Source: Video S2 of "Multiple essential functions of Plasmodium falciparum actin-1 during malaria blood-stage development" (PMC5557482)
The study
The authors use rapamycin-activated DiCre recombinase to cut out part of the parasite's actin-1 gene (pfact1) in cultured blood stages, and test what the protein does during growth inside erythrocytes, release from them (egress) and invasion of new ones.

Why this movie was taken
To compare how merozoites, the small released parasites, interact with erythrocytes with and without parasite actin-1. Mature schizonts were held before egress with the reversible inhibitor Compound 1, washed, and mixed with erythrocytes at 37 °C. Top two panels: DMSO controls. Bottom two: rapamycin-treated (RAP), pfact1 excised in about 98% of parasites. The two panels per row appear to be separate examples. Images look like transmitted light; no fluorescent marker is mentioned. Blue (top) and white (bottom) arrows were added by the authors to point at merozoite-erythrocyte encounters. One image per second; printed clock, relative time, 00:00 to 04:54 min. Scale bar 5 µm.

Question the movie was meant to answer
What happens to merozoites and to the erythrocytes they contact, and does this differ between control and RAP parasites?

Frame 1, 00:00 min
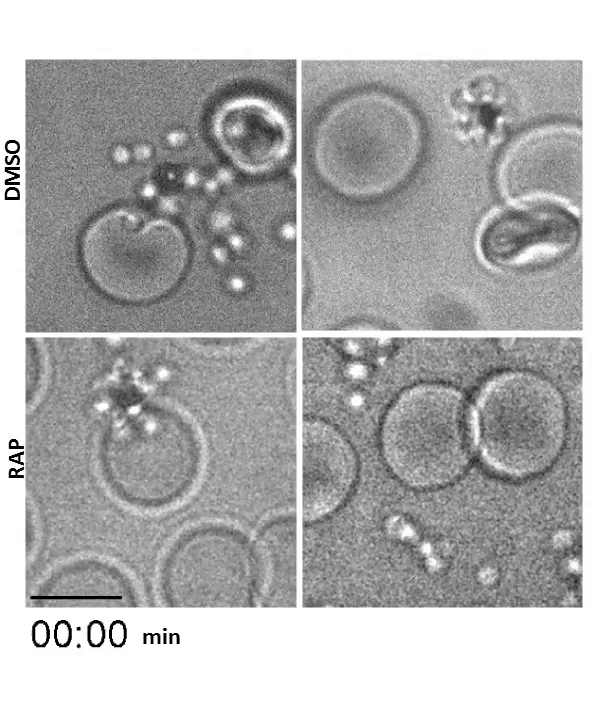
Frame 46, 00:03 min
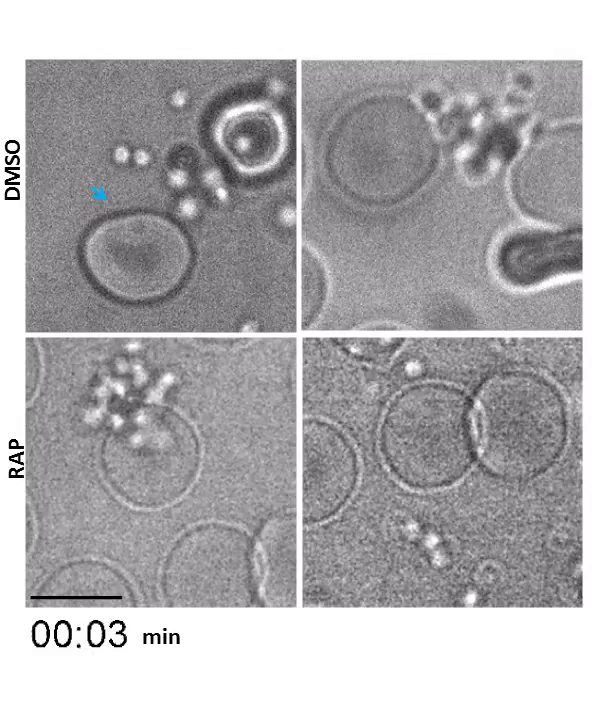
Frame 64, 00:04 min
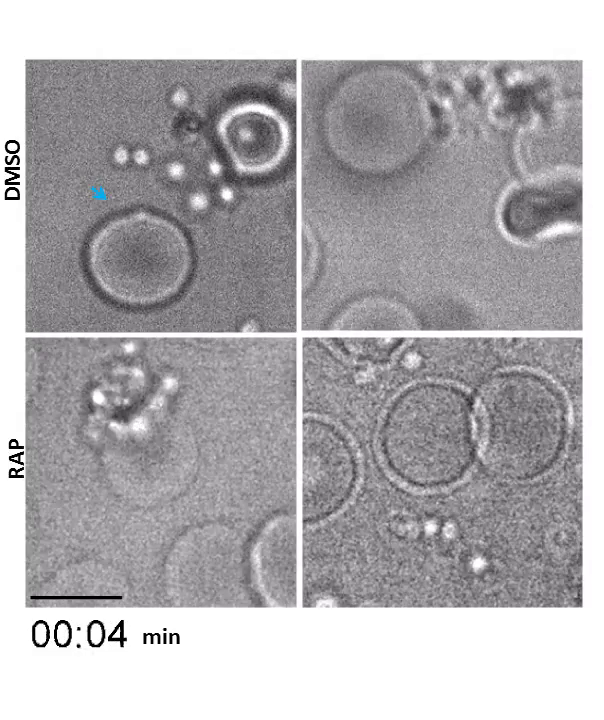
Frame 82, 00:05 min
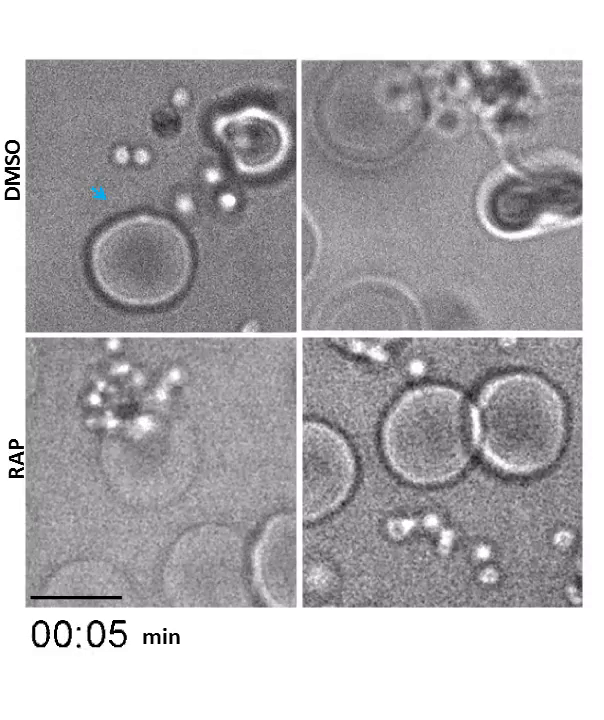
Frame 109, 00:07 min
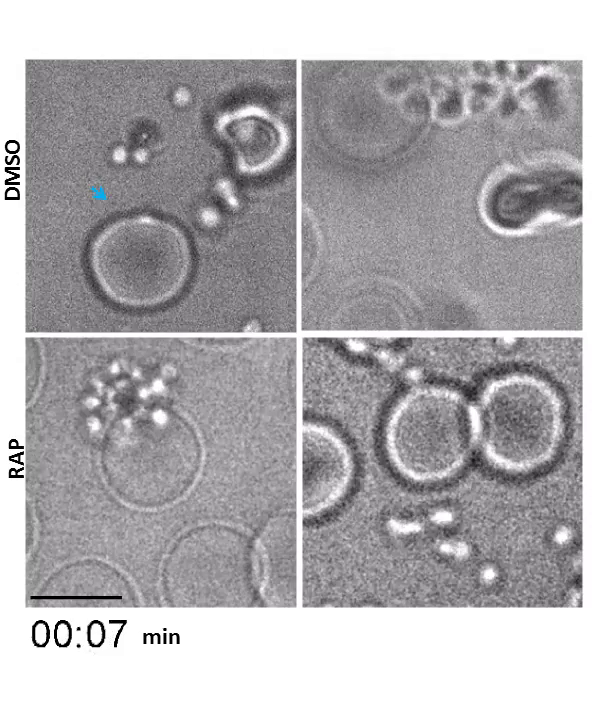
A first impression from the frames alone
Most of the RAP brood stays around its residual body for nearly five minutes after egress. Frames: the RAP merozoites loosen into a ring or cluster within seconds but most remain near the pigment at 04:54, whereas the first control's pigment is bare by about 00:05. Established: actin filaments have been reported around the food vacuole and basal ends of forming daughters. Inference: incomplete final separation, or basal tethers too thin to see, may hold daughters to the residual body, limiting dispersal independently of the invasion motor. Post-egress age at the first frame differs between panels.

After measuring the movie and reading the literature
Malaria daughters lacking actin stay around their leftovers
In one filmed example, daughter parasites treated to lack actin-1 stayed clustered for nearly five minutes around the dark remnant of their mother cell, a division defect the authors already showed and measured in this same paper.

A malaria schizont normally ends its life by splitting into separate merozoites and leaving a residual body, a food vacuole full of dark pigment. The first reader noticed that in one RAP example, treated to delete actin-1, the brood stays round this pigment for nearly five minutes.

The decisive tests of a physical link, membrane imaging or gentle flow, cannot be run on these files. The comparison is also weaker than it looks. Both controls are frozen images after about 18 and 65 seconds, and the second RAP panel after about 2 min 28 s. The first control was already scattered when its clip began. The second is fairer: a tight cluster that comes apart in roughly 15-20 s, partly leaving crop and focus. No control here lasts five minutes.

The persistence itself is real, in one brood of one. The pigment can be followed to the last frame with merozoites about it. Bright spots within 4 um fall from a median of 13 to 8; the top of the cluster is cropped, spots are not exact merozoites, and some daughters leave, so 'most' is unproved. Spots that remain mostly move 0.05-0.27 um between images, against a median 0.89 um for free particles, although cells resting on glass would also be still.

Video S1 supplies longer observation. At about 20-22 minutes, material stays with 7 of 7 RAP remnants examined, but these are the ones the authors arrowed, so it is not a rate. Among free control remnants it is 1 of 11, or 3 of 11 with doubtful cases. I scored these unblinded; an automated texture score failed to separate the groups.

The best explanation is incomplete last-step cytokinesis. What is seen here is clustering; the connection is inferred, and the cause is untested in these movies. The paper fills most of that gap: after egress, 76% of RAP food vacuoles were aberrant, with merozoite material inside a continuous MSP1-positive membrane, while 94% of control vacuoles were normal; SEM and TEM agree. The authors also shook cultures to free loosely attached merozoites, and invasion still failed, so clustering does not by itself explain the invasion block. Threads too thin to see are unsupported.

The result, with its explanation, is already in the source paper, which used this particular clip only for erythrocyte deformation. Similar clusters were reported for PfMOP in 2016, and later for CINCH and formins 1 and 2. What remains is a further close-up example and a caution that frozen control panels are not five-minute controls. As a discovery it scores low.

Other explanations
1. Fully separated merozoites settled or stuck on the glass near the pigment. For: the ring is loose, spots hold fixed places, and in control 1 a pair of merozoites also stays put. Against: attached groups move with the remnant in some Video S1 cases, such as R3, and the paper's MSP1 images show shared membrane. Low mobility alone does not distinguish this from attachment. About 40% that it explains some outer members; about 12% as the whole explanation for this brood. Needs flow; not possible here.
2. Weaker outward burst or retained vacuole membrane. Against: egress looks explosive in Video S1 and is so described. About 10% as contributor.
3. Lack of merozoite motility, so separate cells do not move off. For: actin drives motility. Against: does not predict shared membrane, and control broods scatter within seconds. About 15% as contributor.
4. Post-egress age, focus, crop and frozen panels exaggerate the contrast. Certain for this movie's five-minute comparison; cannot explain Video S1.
5. Sticking to the nearby target erythrocyte. Minor; most of the cluster is not on it.

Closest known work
Nearest: PMC5557482 (source, opened): same parasites, phenotype and explanation, with stronger evidence. Left as new: nothing biological; only one more close-up brood and the frozen-panel caution. 
PMC6688858 (opened): PfFRM2 knockout gives conjoined merozoites round the food vacuole after egress; different gene. It also reports highest F-actin peaks round the food vacuole. 
PMC10439200 (opened): FRM1 knockout merozoites more often stay anchored to the residual body for tens of seconds in live video; different gene, shorter time. 
PMC4853479 (opened): PfMOP knockdown, live video, 15 of 16 egress events aberrant with clusters on the residual body; 8 of 9 controls normal, separate by 28 s. 
PMC6522492 (opened): PfCINCH knockdown, daughters stay attached to one another and the residual body; 5 of 25 control events also aberrant by its score.

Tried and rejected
Ring-texture score round free pigments in Video S1 did not separate DMSO from RAP (19-38 against 22-34); neighbouring cells and floating merozoites fill the ring, so it is uninformative and is replaced by an unblinded visual score. Automated spot counts were not used as merozoite numbers. The control 1 tracker lost the pigment after about frame 160, when it reached another erythrocyte, so only earlier values are used; the control 1 spot counts include erythrocyte edges and were not compared with RAP. RAP 2 was rejected as a repeat because no residual body is in view. Field drift estimates (0.02-0.26 um per axis) are too small to explain free-particle motion.

